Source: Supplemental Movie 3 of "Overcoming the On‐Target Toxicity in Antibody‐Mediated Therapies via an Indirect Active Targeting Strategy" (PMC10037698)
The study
The authors work on antibodies against CD47, a cell-surface protein found on tumour cells and also on blood cells. They prebind the antibody to nanoparticles coated with cancer cell membrane and compare this with free antibody, in cultured cells and in mice.

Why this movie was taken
It is the free-antibody condition of a microfluidic test meant to mimic flow in the body. 4T1 mouse breast cancer cells, a CD47-positive line, were left to attach in the cavity of a chip and then exposed to flowing free anti-CD47 labelled with FITC (green). No nanoparticles are present. A fluorescence microscope recorded in real time; the view is a single panel with green over a grey image of the cells. Frame interval, total duration and scale are not stated for the movie. One figure legend numbers the movies differently, but the main text, the supplement and the green-only signal fit this condition.

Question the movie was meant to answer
What does the green antibody signal do over time under flow, and where is it relative to the cells?

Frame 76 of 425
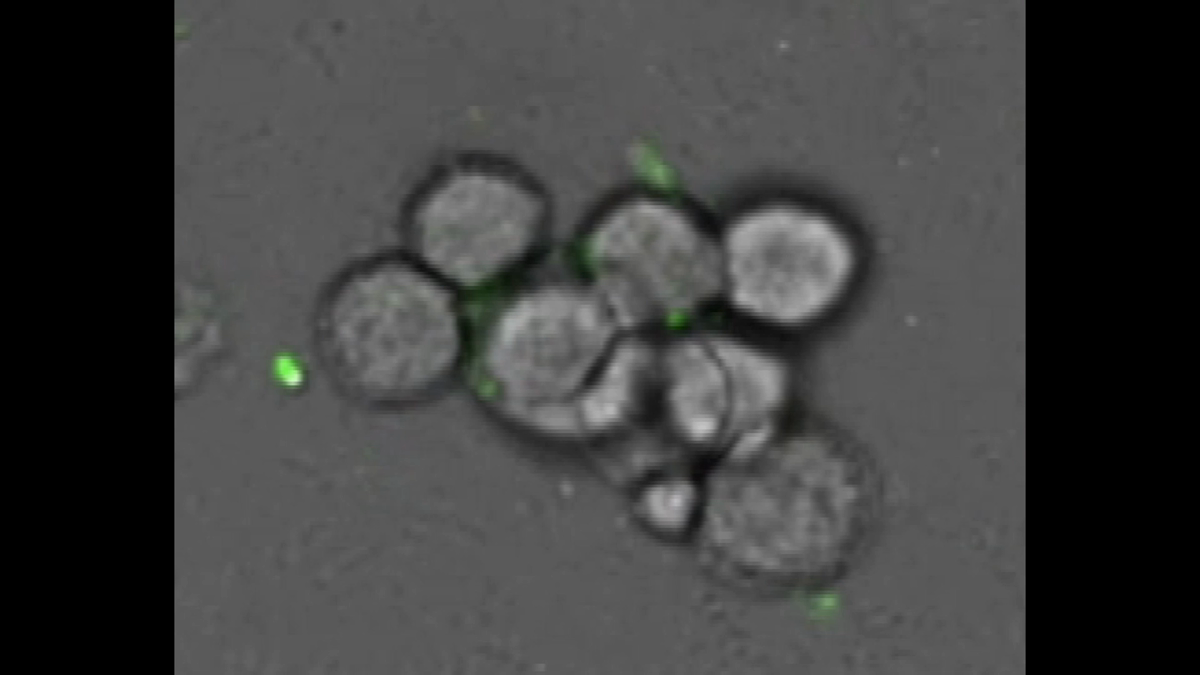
These 4T1 breast cancer cells carry CD47, a membrane protein that binds SIRPα on macrophages and signals them not to engulf the cell. An anti-CD47 antibody can block that signal, but first it has to reach the cell surface and stay bound. Under flow, antibody is continually delivered and unbound molecules are carried off, so lasting FITC signal depends on how fast the antibody binds, how tightly its two arms hold CD47, and whether the cell internalises or sheds the complex. This movie tests that for free antibody, without nanoparticles.

The cells sit in a small cluster, still round and barely spread, which suggests recent or weak attachment; several smaller refractile bodies among them may be blebs or damaged cells. Antibody signal is already present but sparse. It forms faint patches in the clefts between neighbouring cells and a few spots at outer edges, while most exposed membrane shows no continuous rim. CD47 occupancy therefore appears low or below detection. The clefts may favour signal because flow is slower there or because two membranes lie close together; this frame cannot separate binding from trapping. The brightest spot lies off the cells and is probably an antibody aggregate or labelled debris, so brightness alone does not report CD47 binding.

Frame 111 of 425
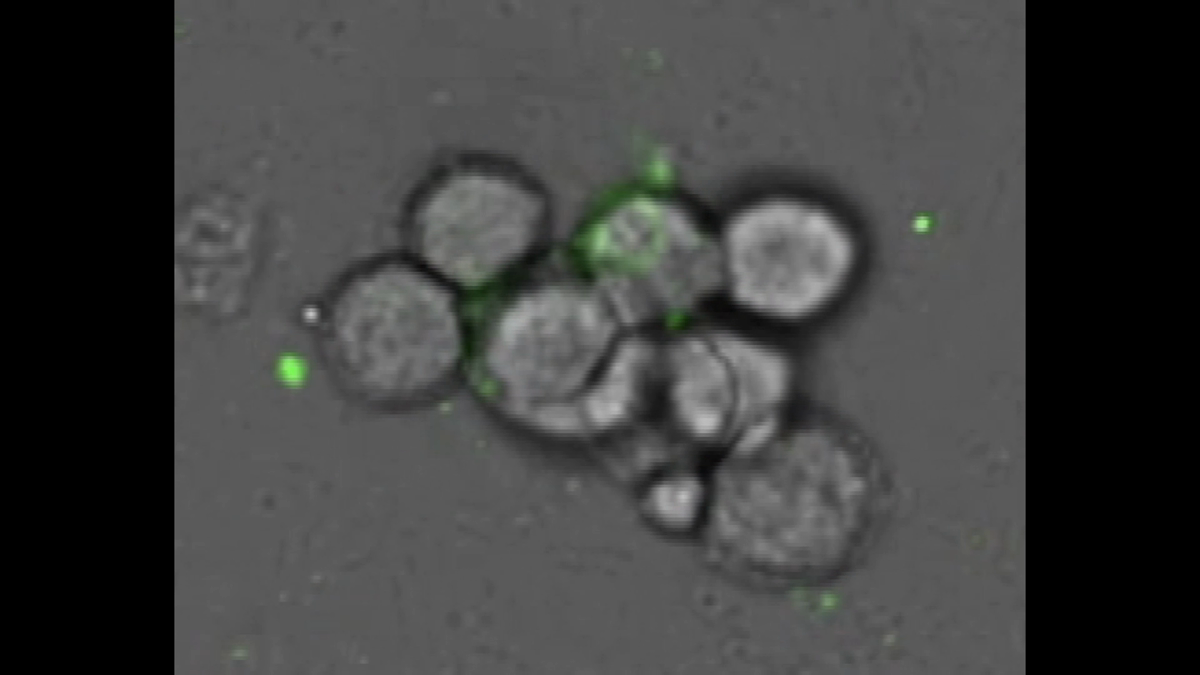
Free antibody is being delivered without visibly building up across the cell surfaces. The cleft patches stay in place, at most about a tenth brighter, so this small pool resists washout, through CD47 binding, trapping or both. Most exposed membrane still lacks a continuous rim. Bright particles, probably antibody aggregates or labelled debris, appear at changing positions; one overlies the right-hand cell briefly and is then gone, so contact, if it occurred, did not hold.

Two things change at the end. A ring of FITC about half a cell wide now lies over the upper central cell, without a distinct grey body of that size. Gradual CD47 labelling should not appear so suddenly in one place; a labelled vesicle or membrane fragment has more likely arrived over the cell, as a similar faint ring did earlier beside the left-hand cell. Only persistence would suggest capture. At the same time a pulse in the flow probably tilts the loosely held cells: the right-hand and lower right-hand cells and the small refractile body shift together by a few per cent of a cell diameter, and a granular, cell-sized body swings into view beyond the left-hand cell. The bright body's grey image jumps to that cell's edge while its FITC stays off it, probably because the two channels were exposed at different moments.

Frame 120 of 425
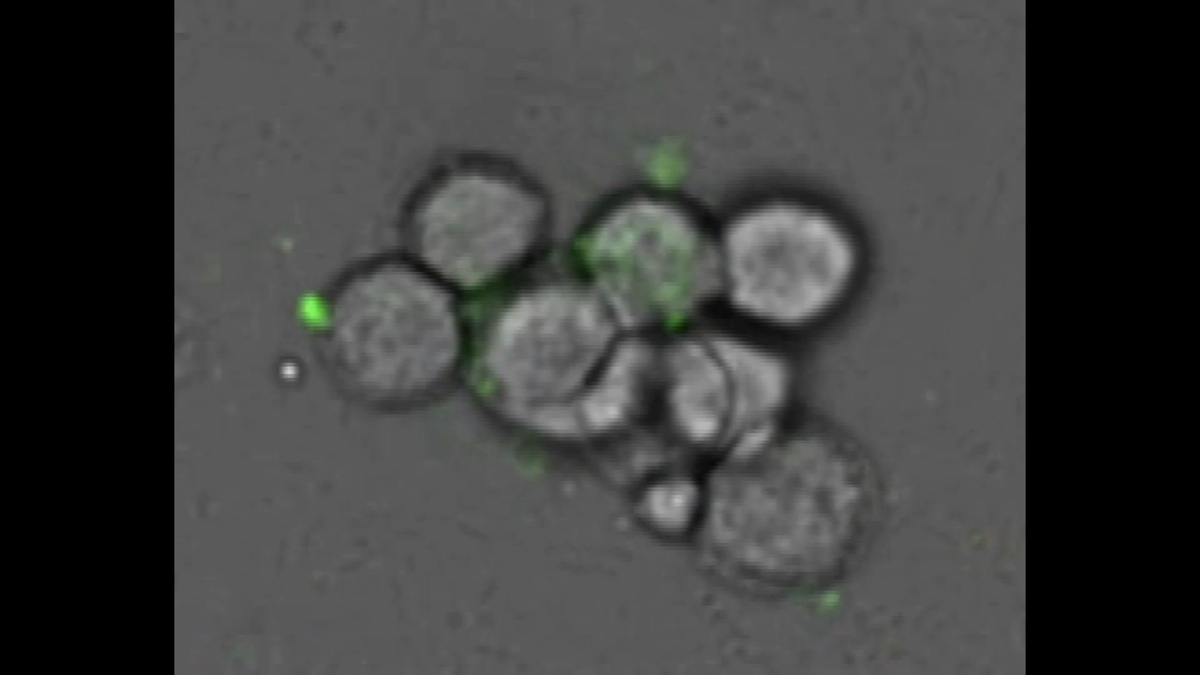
The labelled body over the upper central cell is moving across its face rather than being captured where it arrived. The ring seen before is now a larger, smeared ring over the middle of the cell, displaced by about a quarter of a cell width, and carries most of the same total FITC. One vesicle or membrane remnant sliding or rolling over the cell explains this better than antibody binding evenly to CD47; the left-edge patch that was there before it stays.

The cells tilted by the pulse have settled back, which fits weak attachment that yields to flow. The bright body's FITC now lies against the outer edge of the left-hand cell while its grey image is back at the resting spot, the reverse of the previous mismatch. One mobile particle caught at different moments in the two channels would give both, so how long it touches the cell is uncertain.

The cleft signal remains in place with little change, supporting a retained pool. Most other exposed membrane still lacks a rim, so delivery continues without detectable widespread accumulation.

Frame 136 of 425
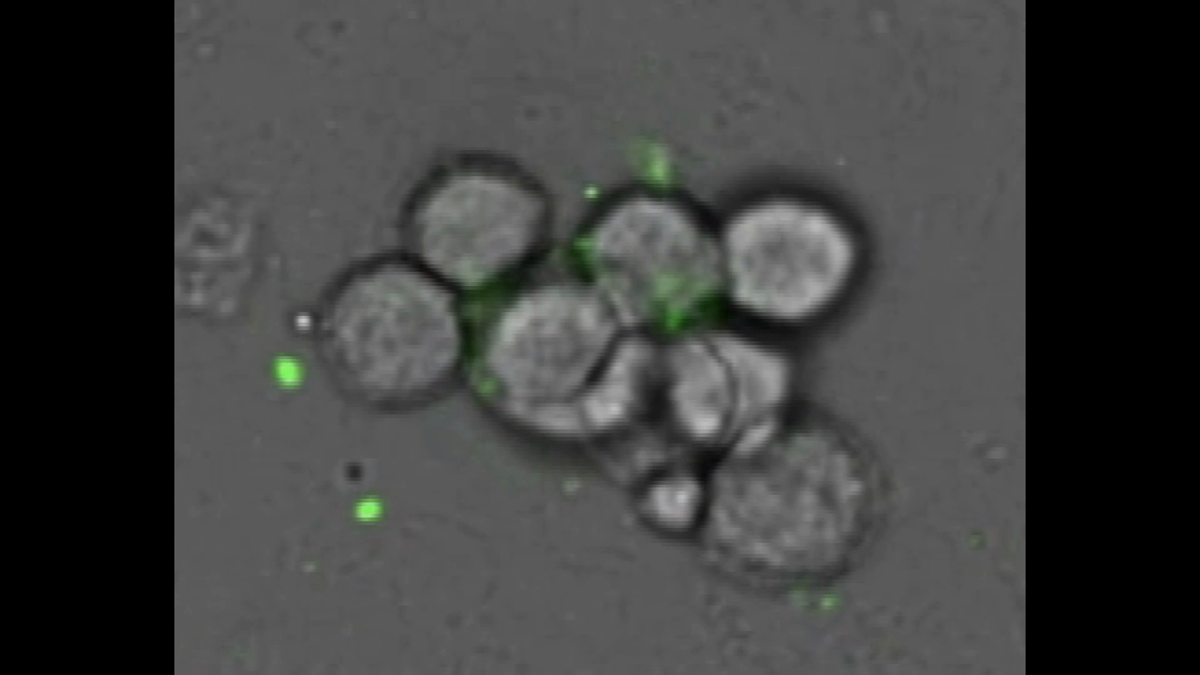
The labelled body that arrived over the upper central cell continues across it and comes to rest low on its face, partly in the cleft with the right-hand neighbour. It first appears as a compact disc there and then flattens into the cleft, while the upper face it crossed is left almost clear. Antibody cross-linking can cluster CD47 into a cap, but the same body carried along by flow fits the ring, smear and disc better, so the signal it brought is poor evidence for bound antibody across the face. The left-edge patch and older cleft pool barely change, so sheltered contacts still retain signal best. The FITC plume just outside this cell changes shape but stays, as if tethered.

The bright body's FITC leaves the left-hand cell, so that contact did not hold. At the end another flow pulse shifts the right-hand and lower right-hand cells together, and now the bright body's grey image is at the left-hand cell while its FITC stays back. A second bright particle also has an offset grey counterpart, supporting a time lag between channels. Exposed membranes still lack a continuous rim, so CD47 labelling has not visibly spread.

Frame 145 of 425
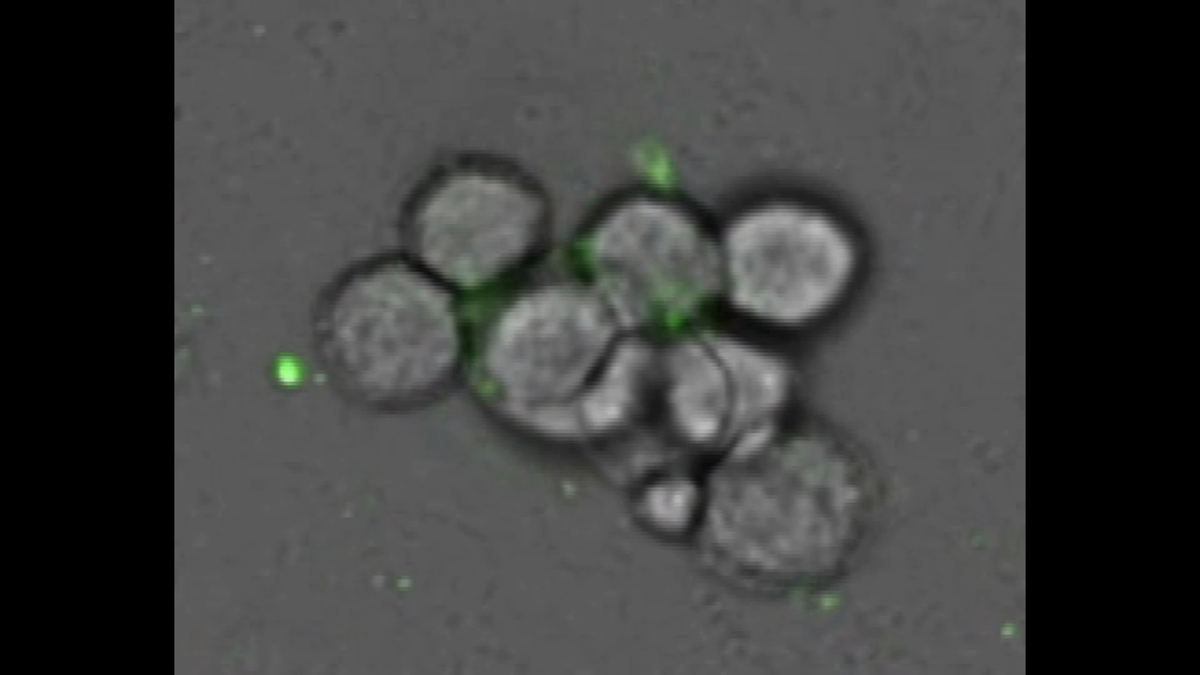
The cells keep the same few antibody pools while loose labelled material around them turns over, so free antibody is still being delivered without visibly widening CD47 coverage on exposed faces. The body lodged low on the upper central cell stays in the cleft but loses about a fifth of its FITC. Remaining there through continued flow shows it is held for now, though CD47 binding and entrapment would look alike. The older cleft pool strengthens by roughly a sixth, the first clear gain outside that body; the left-edge patch and the plume persist, so retention still favours sheltered or tethered sites.

By contrast, the second bright particle and a small spot beside the upper central cell have gone, as expected for unbound aggregates or debris. The tilted cells have settled back, and the brightest body's FITC and grey images coincide again just off the left-hand cell, as they should when the pulse has passed. Exposed membranes still lack a continuous rim, and the cells remain round.

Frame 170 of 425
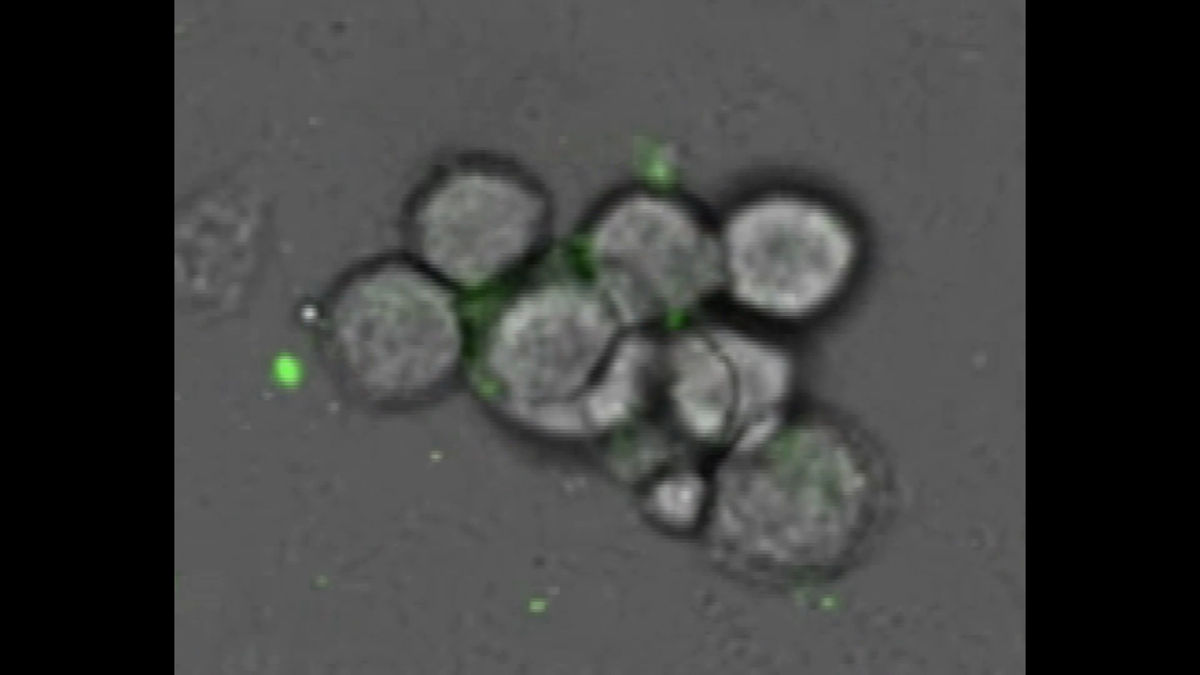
Free antibody is starting to appear on cell faces, faintly, while the labelled body on the upper central cell is largely lost. Its patch shrinks early to the small spot that lay in that cleft before it arrived, so most of it was loose or weakly held, and it left little behind.

Meanwhile, the pale body beside the small refractile one gains a faint patch that persists, the left-hand cell's face becomes faintly speckled, and the lower right-hand cell shows mottled FITC across its upper face late in the interval. Early CD47 binding could produce this, but the last patch is new, has no matching rim, and appears while the cell is displaced, so material passing overhead is still possible. The older cleft pool now joins the left-edge patch more continuously, a hint of accumulation in sheltered contacts.

The bright body's FITC again reaches the left-hand cell and retreats. At the end another flow pulse shifts the right-hand and lower right-hand cells and the refractile body together, swings the bright body's grey image to the left-hand cell, and brings the granular, cell-sized body back into view. Its return at the same moment as before suggests that it is tethered nearby and rocks with the flow rather than drifting past.

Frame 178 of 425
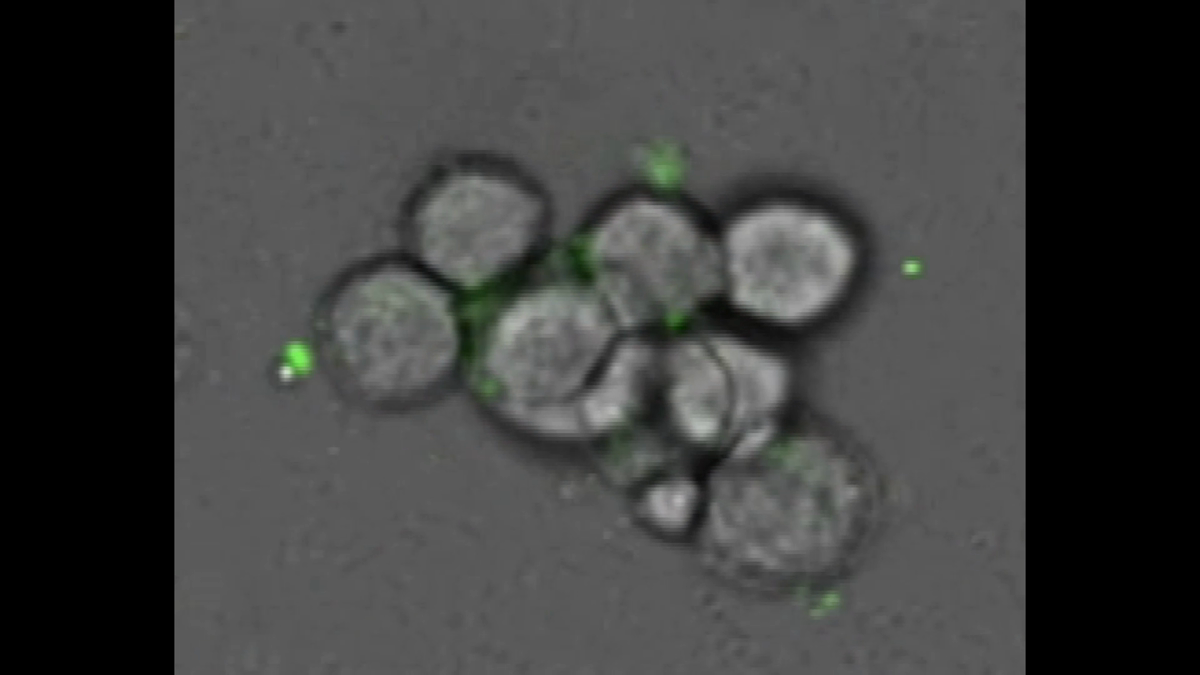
The lower right-hand cell keeps most of its newly acquired antibody signal. The mottled FITC across its upper face weakens by about a third but remains well above its earlier level, strongest near the contact with the cluster. Part was probably loose material or an effect of the cell's tilt, and the rest is the first exposed-face signal to outlast a change of scene on this cell; sparse CD47 binding is possible. The cell, the small refractile body beside it and the right-hand cell settle back together as the flow pulse passes, which suggests weak attachment that yields to flow.

The older cleft pool, the left-edge patch and the remnant below the upper central cell persist without clear gain, and exposed membranes still lack a rim. The granular body swings out of view with the same relaxation, several small particles have cleared, and a new one lies beyond the far right-hand cell.

The whole scene holds still, then changes in one step, so each image is held for about eight frames; apparent abruptness therefore carries little weight, because slower change between acquisitions would look the same.

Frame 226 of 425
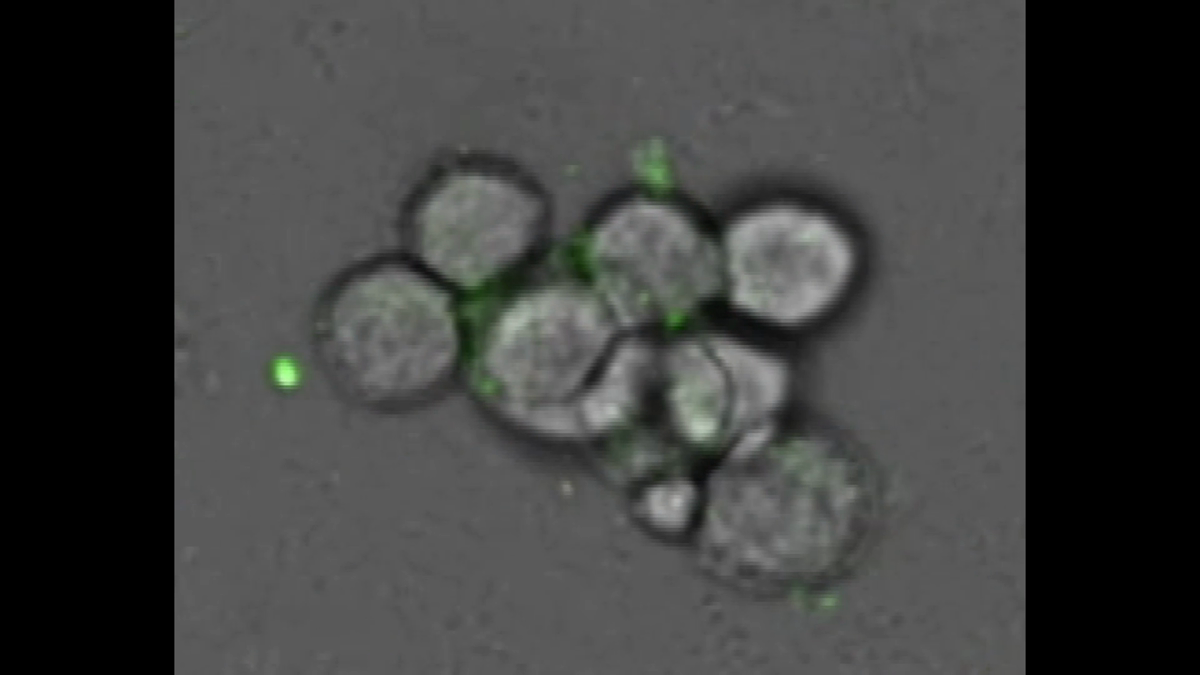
The cells hold a little antibody on several faces and gain slightly, but stable CD47 coverage still has not appeared. The lower right-hand cell keeps its mottled FITC across the upper face at an even strength through several scenes, so this patch was not just passing material. The left-hand cell keeps its faint speckle, the upper left-hand and central cells slowly gain a fainter one, and the neighbouring pale body shows a new patch by the end. Sparse CD47 binding over several cells could produce this, though no rim matches it.

The cleft pool, left-edge patch and remnant below the upper central cell hold with little gain, so sheltered sites remain the strongest reservoir. Small particles pass in a burst and clear, one drawn into a streak by its motion, confirming continued flow.

The bright body's FITC returns to the left-hand cell, stays briefly, then retreats to the same spot, while its grey image stays at rest. Because the reverse mismatch has also occurred, one tethered particle imaged at different moments explains it best. A faint FITC haze appears beyond the left-hand cell only while the bright body's FITC is displaced, so it may belong to the granular body swinging with it.

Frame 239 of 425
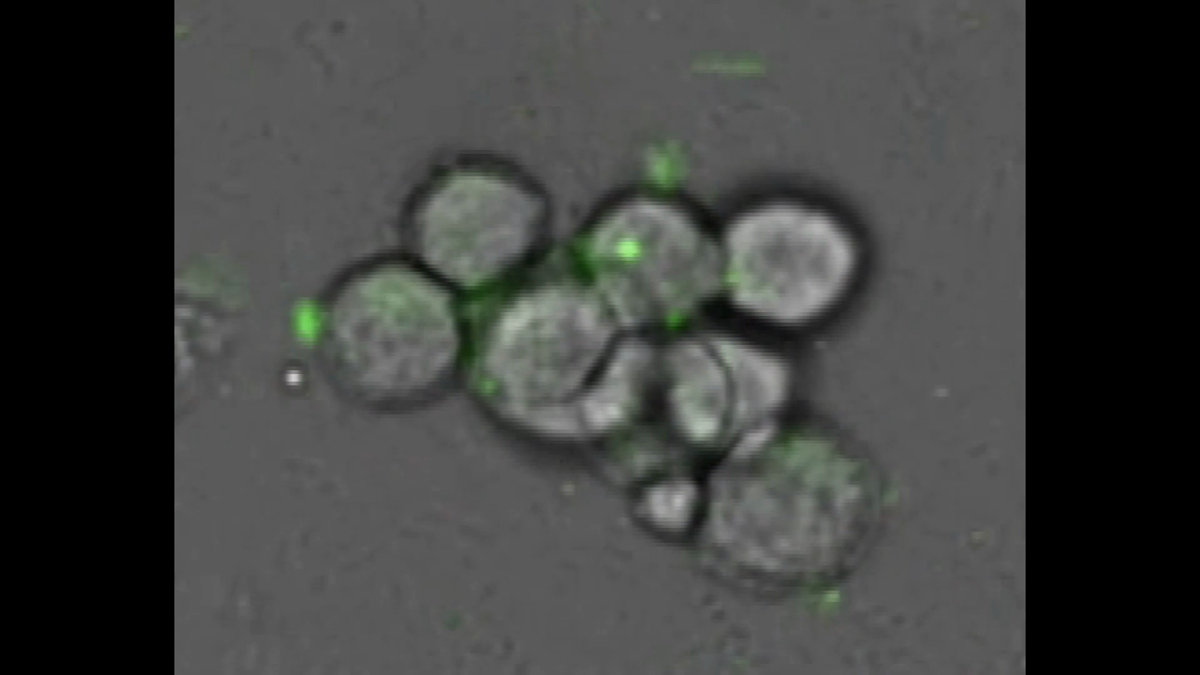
Free antibody now builds up on most of the exposed cell faces at once, the clearest step toward surface labelling so far. Face signal roughly doubles over the interval: the mottling on the lower right-hand and left-hand cells strengthens about twofold, and the upper left-hand and central cells brighten too, while open background does not. The shared timing favours antibody binding or settling onto many cells, with CD47 the likely partner, over chance particles on one cell; image compression may sharpen the step. The cleft pool gains much less in proportion, and no continuous rim forms.

The rise begins with a burst of bright particles, one nearly half a cell wide and probably an aggregate, which crosses and clears. A denser bolus of antibody arriving then may have driven both, but the movie does not report its concentration. A compact spot then appears over the upper central cell, and faint FITC at the right-hand cell's inner edge; both are too new to call captured.

The bright body's FITC again touches the left-hand cell while its grey image stays at rest, and a haze lies displaced the same way from the granular body, consistent with channel lag as both sway.

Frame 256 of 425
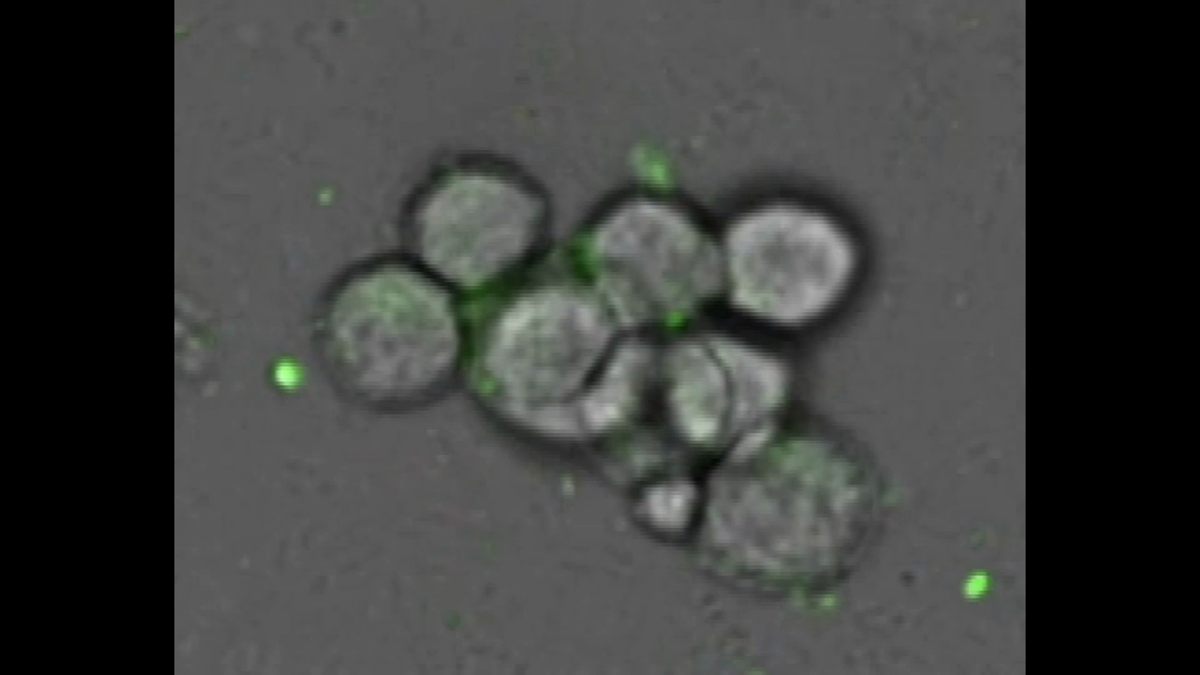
The cells keep the antibody they have just gained, while larger labelled particles touch the cluster without being captured. The left-hand and lower right-hand cells hold their stronger mottling, and the upper left-hand and central cells their fainter signal, through the scene changes. This persistence favours retained antibody, probably some of it on CD47, over passing material. A thin, broken band also appears late along the lower right-hand cell's lower edge, the first hint of edge labelling there, but it is far from a continuous rim. The dots just outside that edge are older and may be stuck to the chip floor.

The compact spot over the upper central cell has gone, and the signal at the right-hand cell's inner edge has largely faded, so neither was firmly held. Another bright particle overlies the pale central body and then clears. It and a later particle beyond the lower right-hand cell each have a dark grey counterpart offset to the same side, which supports a channel lag during flow. The bright body returns to its usual spot off the left-hand cell. The plume swings but stays attached, and the cleft pools hold with a slight gain.

